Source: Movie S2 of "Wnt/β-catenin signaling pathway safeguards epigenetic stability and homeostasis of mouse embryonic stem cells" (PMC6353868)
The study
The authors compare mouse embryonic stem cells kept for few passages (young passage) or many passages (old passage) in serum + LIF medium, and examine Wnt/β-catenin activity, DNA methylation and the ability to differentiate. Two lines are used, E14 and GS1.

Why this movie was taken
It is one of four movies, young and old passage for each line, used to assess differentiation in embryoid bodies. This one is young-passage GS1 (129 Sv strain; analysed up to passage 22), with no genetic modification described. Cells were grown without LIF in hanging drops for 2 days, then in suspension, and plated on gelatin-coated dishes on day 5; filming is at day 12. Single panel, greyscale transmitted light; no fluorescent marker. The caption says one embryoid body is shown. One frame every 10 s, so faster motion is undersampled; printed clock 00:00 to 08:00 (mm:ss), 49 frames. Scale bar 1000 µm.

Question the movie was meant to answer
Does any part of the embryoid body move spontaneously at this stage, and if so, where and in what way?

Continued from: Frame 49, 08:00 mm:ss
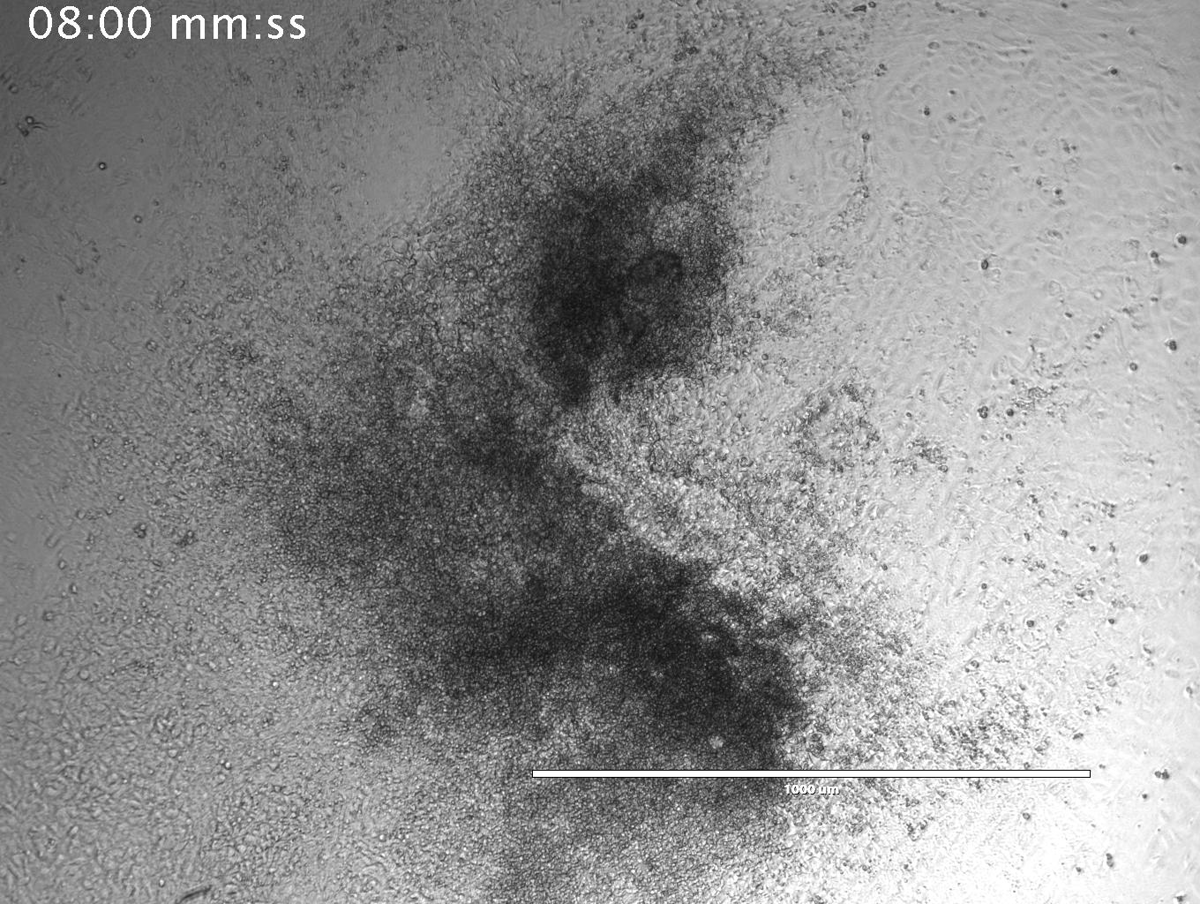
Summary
This young-passage GS1 embryoid body contains a contracting band about 0.8 mm long, running down the flank of the upper dense mass and through the 0.4 mm strip between the two masses. It was displaced in about 25 of 49 samples, from 00:00 to 07:30. In between, for example at 00:40, 06:20 and 08:00, its cells lay in the same resting places. At full shortening (00:20, 01:00, 01:20, 04:30, 05:50, 07:30) the strip's cells were drawn inward by about 5 µm on average and up to 8 µm, into nearly the same sharp arrangement each time. Fast shortening and elastic recoil explain this better than crawling.

The flank moves first: at 01:50, 02:50, 03:50, 05:30, 06:30 and 07:20 it had shifted while the broader strip was at or near rest. It also relaxes first. A ring-shaped cluster in the outgrowth moved about 1 to 2 µm in six samples up to 05:20, always late in the strip's cycle. The likely source is coupled cardiomyocytes. In such cells pacemaker-like firing spreads through gap junctions, calcium rises, actomyosin shortens, and calcium removal lets the tissue relax. None of those steps is visible here.

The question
Yes: the flank of the upper mass, the strip below it and a small cluster in the outgrowth move spontaneously. The movie answers "whether" and "where" clearly. It shows much of "in what way": the strip's cells converge inward, then return without lasting displacement. Comparing 04:20 with 04:30, and 07:30 with 07:40, shows it best. The order flank then strip is an inference: samples come from different beats, but all fit one path, and the flank-first samples are blurred, as expected of the faster contraction phase. True rate and rhythm cannot be read at one frame per 10 s. Heart muscle is likely but unconfirmed, and small movements inside the opaque masses could be missed. In the companion movie of old-passage GS1 tissue, no comparable moving region appears, but one movie of each kind is too few to compare passages.

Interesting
1. The beat seems to start beside the upper mass and travel down the strip, stretching the strip's upper end toward the mass before it shortens. I am fairly sure of the mechanical order, less sure that it follows electrical spread. Filming at 50 frames per second or faster with a calcium or voltage dye would show where firing begins and how fast it travels.

2. The ring-shaped cluster, about 0.2 mm beyond the strip's edge, was caught moving only when the strip was late in relaxation or had just relaxed (00:50, 01:30, 02:30, 04:00, 04:40, 05:20). Chance is unlikely, so it is probably coupled with a delay, yet it was still at 00:10, 03:10 and 05:40, at similar stages. Conduction may sometimes fail, or its twitch may be brief. Voltage imaging, with cardiac troponin T and connexin 43 staining of the tissue between, would test this.

3. Active spells began 40 to 70 s apart and opened at different stages of contraction. This could mean bursts of firing, or a nearly steady beat with slightly variable timing, undersampled by the camera. I am sure the samples do not step evenly through one cycle, unsure of the cause. A few minutes of fast filming would separate the two.

